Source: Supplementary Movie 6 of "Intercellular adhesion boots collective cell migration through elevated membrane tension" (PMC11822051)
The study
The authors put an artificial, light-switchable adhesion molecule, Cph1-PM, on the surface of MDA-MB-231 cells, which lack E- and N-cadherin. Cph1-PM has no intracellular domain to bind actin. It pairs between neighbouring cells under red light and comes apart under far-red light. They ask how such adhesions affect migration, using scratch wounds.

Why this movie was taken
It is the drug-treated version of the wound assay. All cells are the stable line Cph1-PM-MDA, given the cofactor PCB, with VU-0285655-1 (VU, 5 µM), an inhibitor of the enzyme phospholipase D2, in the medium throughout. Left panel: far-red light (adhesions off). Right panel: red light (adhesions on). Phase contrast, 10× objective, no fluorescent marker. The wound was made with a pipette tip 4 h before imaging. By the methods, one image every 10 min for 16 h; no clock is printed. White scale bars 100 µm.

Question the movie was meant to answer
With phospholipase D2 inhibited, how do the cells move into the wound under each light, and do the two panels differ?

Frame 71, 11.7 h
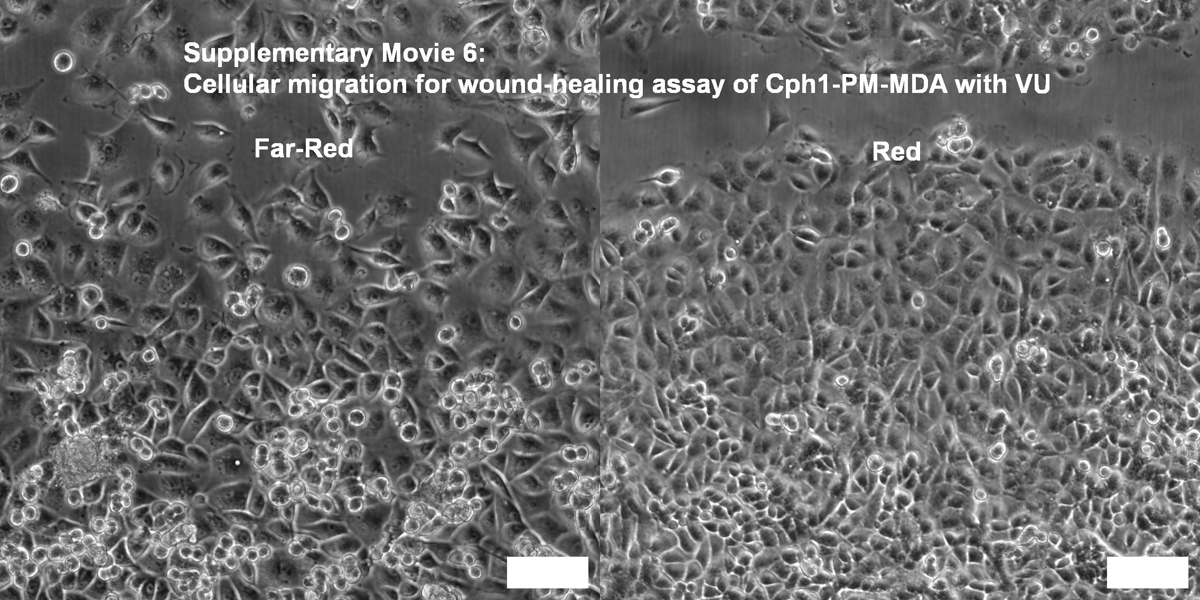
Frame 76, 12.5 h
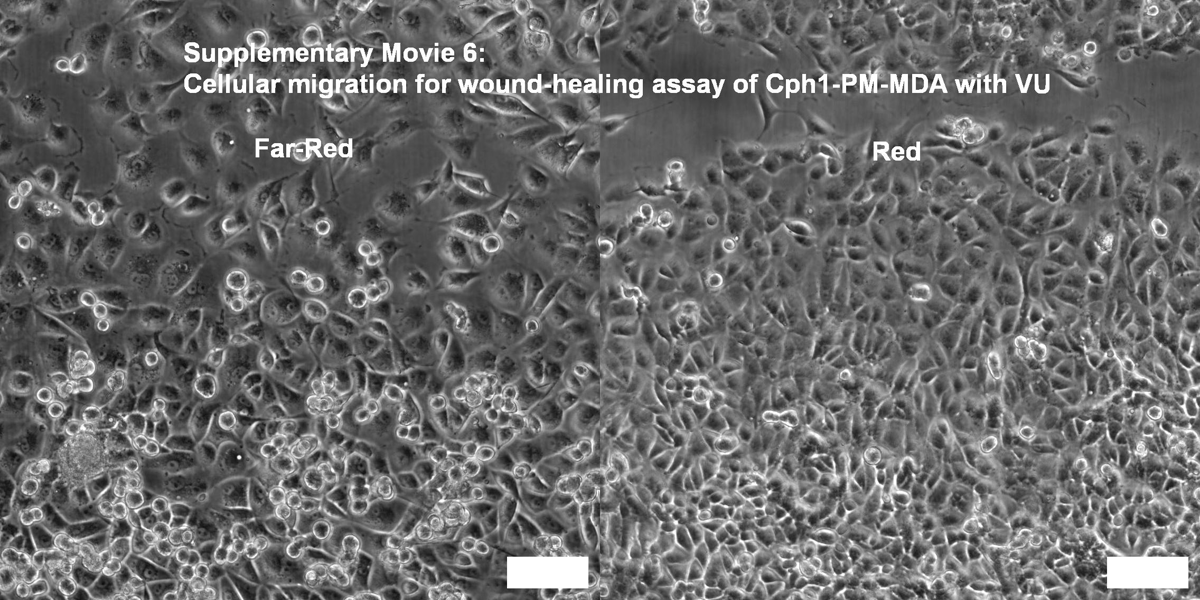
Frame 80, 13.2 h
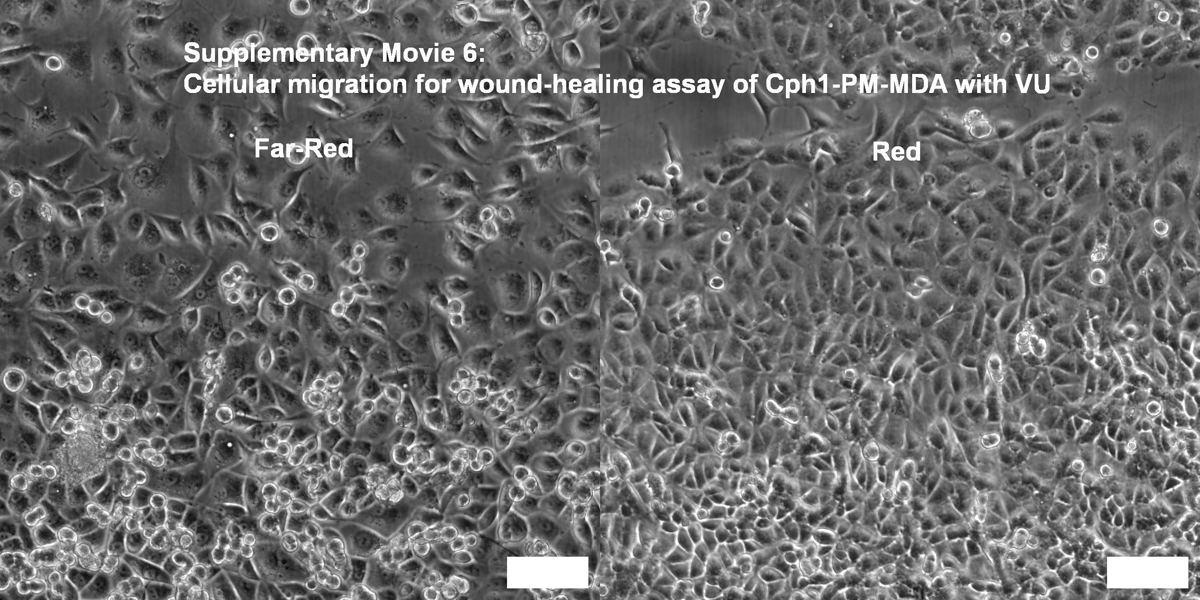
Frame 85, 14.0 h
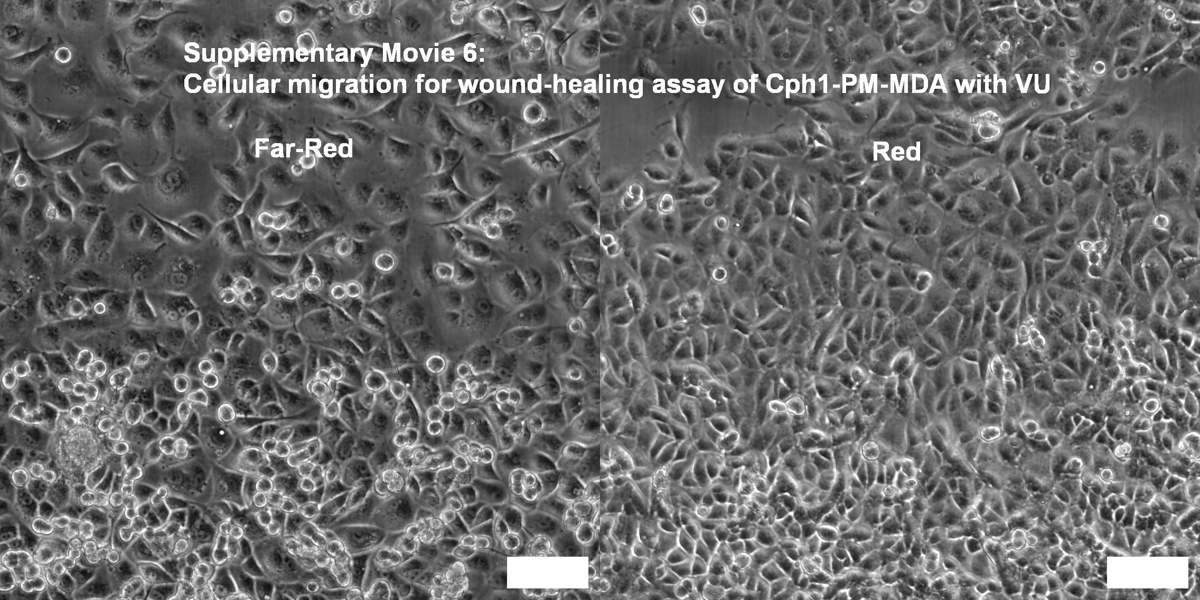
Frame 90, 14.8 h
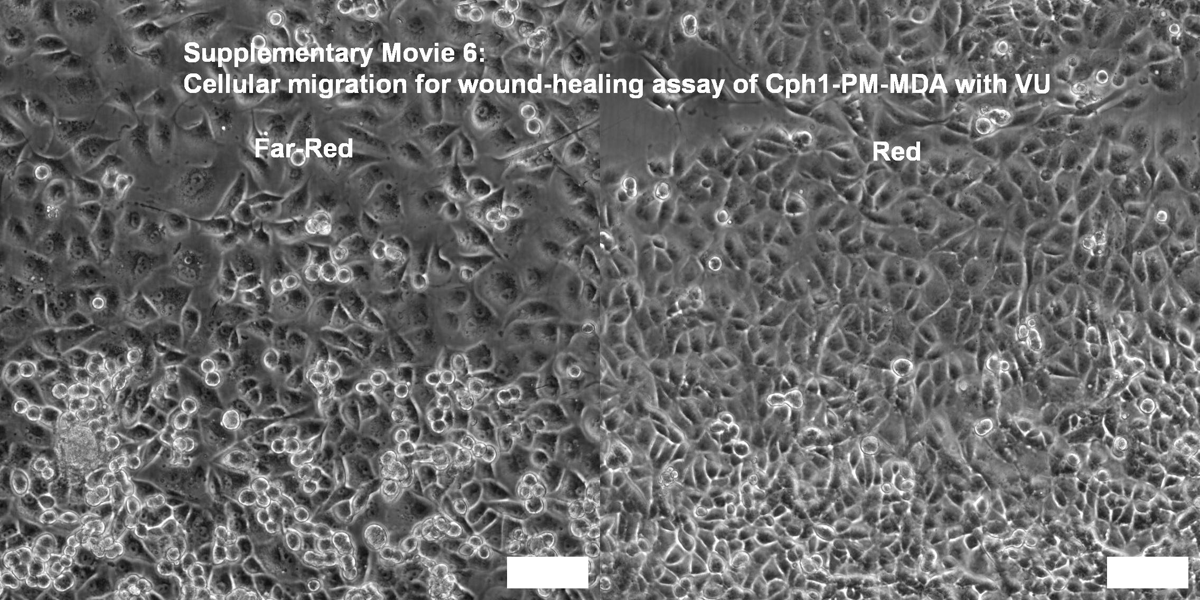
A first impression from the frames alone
A fairly sharp, nearly stationary boundary separates flat migrated cells from a zone of rounded, clumped cells. Seen: from about 11.5-12.5 h the far-red population splits into two zones. Cells that moved into the former gap are flat and broad, while the region behind is filled with bright round cells. The line between them is abrupt over one or two cell widths. By eye it stays in nearly the same place to 16 h, not far behind the original wound edge, while cells on both sides move and divide. The notes describe clumps but not this boundary. Inference: a simple density gradient should be smoother and should relax toward the wound. A pinned edge suggests the substrate or cell history matters, for example old sheet territory with depleted or remodelled matrix, or a density threshold above which cells lose substrate grip. Red also keeps packed cells deep behind broad ones, but with a softer transition.

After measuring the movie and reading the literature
Piled round cells stop at a straight line
In one of eight wound panels measured, round cells piled up over the old sheet but stopped abruptly along a nearly straight line about 70 µm behind where the wound edge stood at the start of filming; the tissue at that line was hardly moving on average, and the cause was not tested.

When a scratched layer of these cells heals, cells at the edge spread into free space while those behind stay crowded. The first reader saw, late in the drug-treated far-red panel, an abrupt line between flat cells ahead and round, clumped cells behind, and suggested that the substrate or cell history pinned it.

The line is there in that one panel, 1 of 8 measured. Bright round-cell signal jumps from about 0.5 % to 6-7 % of the area within about 13-30 µm, at y about 360 px, some 70 µm behind the median wound edge at 0 h. It replaces a smooth ramp from about 10 h, and from about 14 h is level to within 11-16 µm across the field. Two chance tests disagree in strength. Sliding image columns past each other rarely gives such a step from frame 78 on (p 0.02 or less with ten columns, up to 0.05 with five), but at frames 61-78 it is marginal. Scattering whole clumps is often not significant and has power of only 0.55. The flat zone also holds some clumps. No seam or mark on the dish was found.

The inference from 'stationary' is not supported. Cells jostle there at roughly 12-17 µm/h, but net flow is only 1.4-3.6 µm/h after 8 h. The line crept forward about 16 px while tracers at its position went about 5 px the same way. A line in tissue with nearly no net motion needs no pin. Backward tracing puts cells on both sides inside the old sheet at 0 h, and the line does not follow the tilt of the 0 h edge. Of 7 other panels, 6 show no aligned step and wild-type MDA gives a hint.

The simplest account, inferred, is crowding: round cells build up on slow old sheet, as they do without the drug. Against it, my weak density proxy shows no step and the denser red panel has no line. Rounding out of crowded layers is known. The original scratch track remains possible: filming began 4 h after wounding, crude back-extrapolation of the edge lands within about 20 px of the line, and matrix in a scratch path is undefined. Matrix staining or a barrier wound would decide; neither exists here. Fig. 4 shows this condition only at 0 and 3 h, and the passages read do not mention the line.

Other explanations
1. Substrate or scratch-line memory, about 15 %. For: the line is straight and level, and imaging began 4 h after wounding. The far-red edge went forward about 44 px in the first 4.5 h; run back 4 h that gives y about 340, within about 20 px of the line (crude, assumes constant speed). Against: no visible mark; not parallel to the 0 h edge; 6 of 7 other panels lack it; absent until about 10 h; the line creeps. Deciding test (matrix stain, barrier wound) cannot be run here.

2. Coincidence of clumps in a smooth gradient, as a pure chance alignment, about 12 %. For: clump-scatter null often not significant and the panel was picked by eye. Against: column-slide test. This overlaps with the crowding account, which also needs some luck for straightness.

3. Density threshold for loss of grip, about 8 %. For: round cells build up only behind the line. Against: no density step (weak proxy), and the packed red panel has a gradual profile, about 225-300 µm wide.

4. Cell history, old sheet against migrated cells, about 5 %. Against: tracers run back from y 340 and y 362 at frame 97 reach y about 382 and 395 at 0 h, both inside the old sheet. Optical flow may underestimate displacement, so this is not final.

5. Drug, lack of feeding or dying cells, about 4 %. Round clumps also occur without VU, so the drug is not required; it does not explain a line.

6. Stitch, focus or illumination artefact, about 1 %: no seam by eye, cells cross it.

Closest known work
Nearest opened: PMC11378474 (opened at keywords), a review of jamming and live-cell extrusion from overcrowded migrating monolayers. Same: crowded cells lose focal adhesions and leave the layer. Differs: epithelial, and no sharp stationary line in the passages read.

PMC11032384 (opened at keywords): matrix in a scratch path is undefined and may or may not have been removed. Same: a reason a scratch could leave spatial memory. Differs: no rounding boundary shown.

PMC5990758 (abstract only): density sets velocity in migrating monolayers. PMC8278480 (abstract only): MDA-MB-231 and MCF-7 split into adherent and spheroid cells, in simulated microgravity.

Left as new: only the straightness of the line in one field. No paper describing it was found in checks, a limited title and abstract search.

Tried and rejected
Ring-template detection missed most clumped cells, so bright-halo fraction was used. It does not separate mitotic, dead and piled cells. Block-matching PIV returned no output and was replaced by dense optical flow, checked on one synthetic 4,-2 px shift, which does not prove accuracy on deforming cells. A bright speck hoped to be a stage marker moved, so stage drift was not independently measured. The clump-scatter null depended on clump definition and had power 0.55, so a column-slide null was added. The first cross-panel comparison used a fixed brightness threshold, unfair to dim panels, and was repeated with matched thresholds. The cell-density proxy was noisy; it found no step and is reported as evidence against.

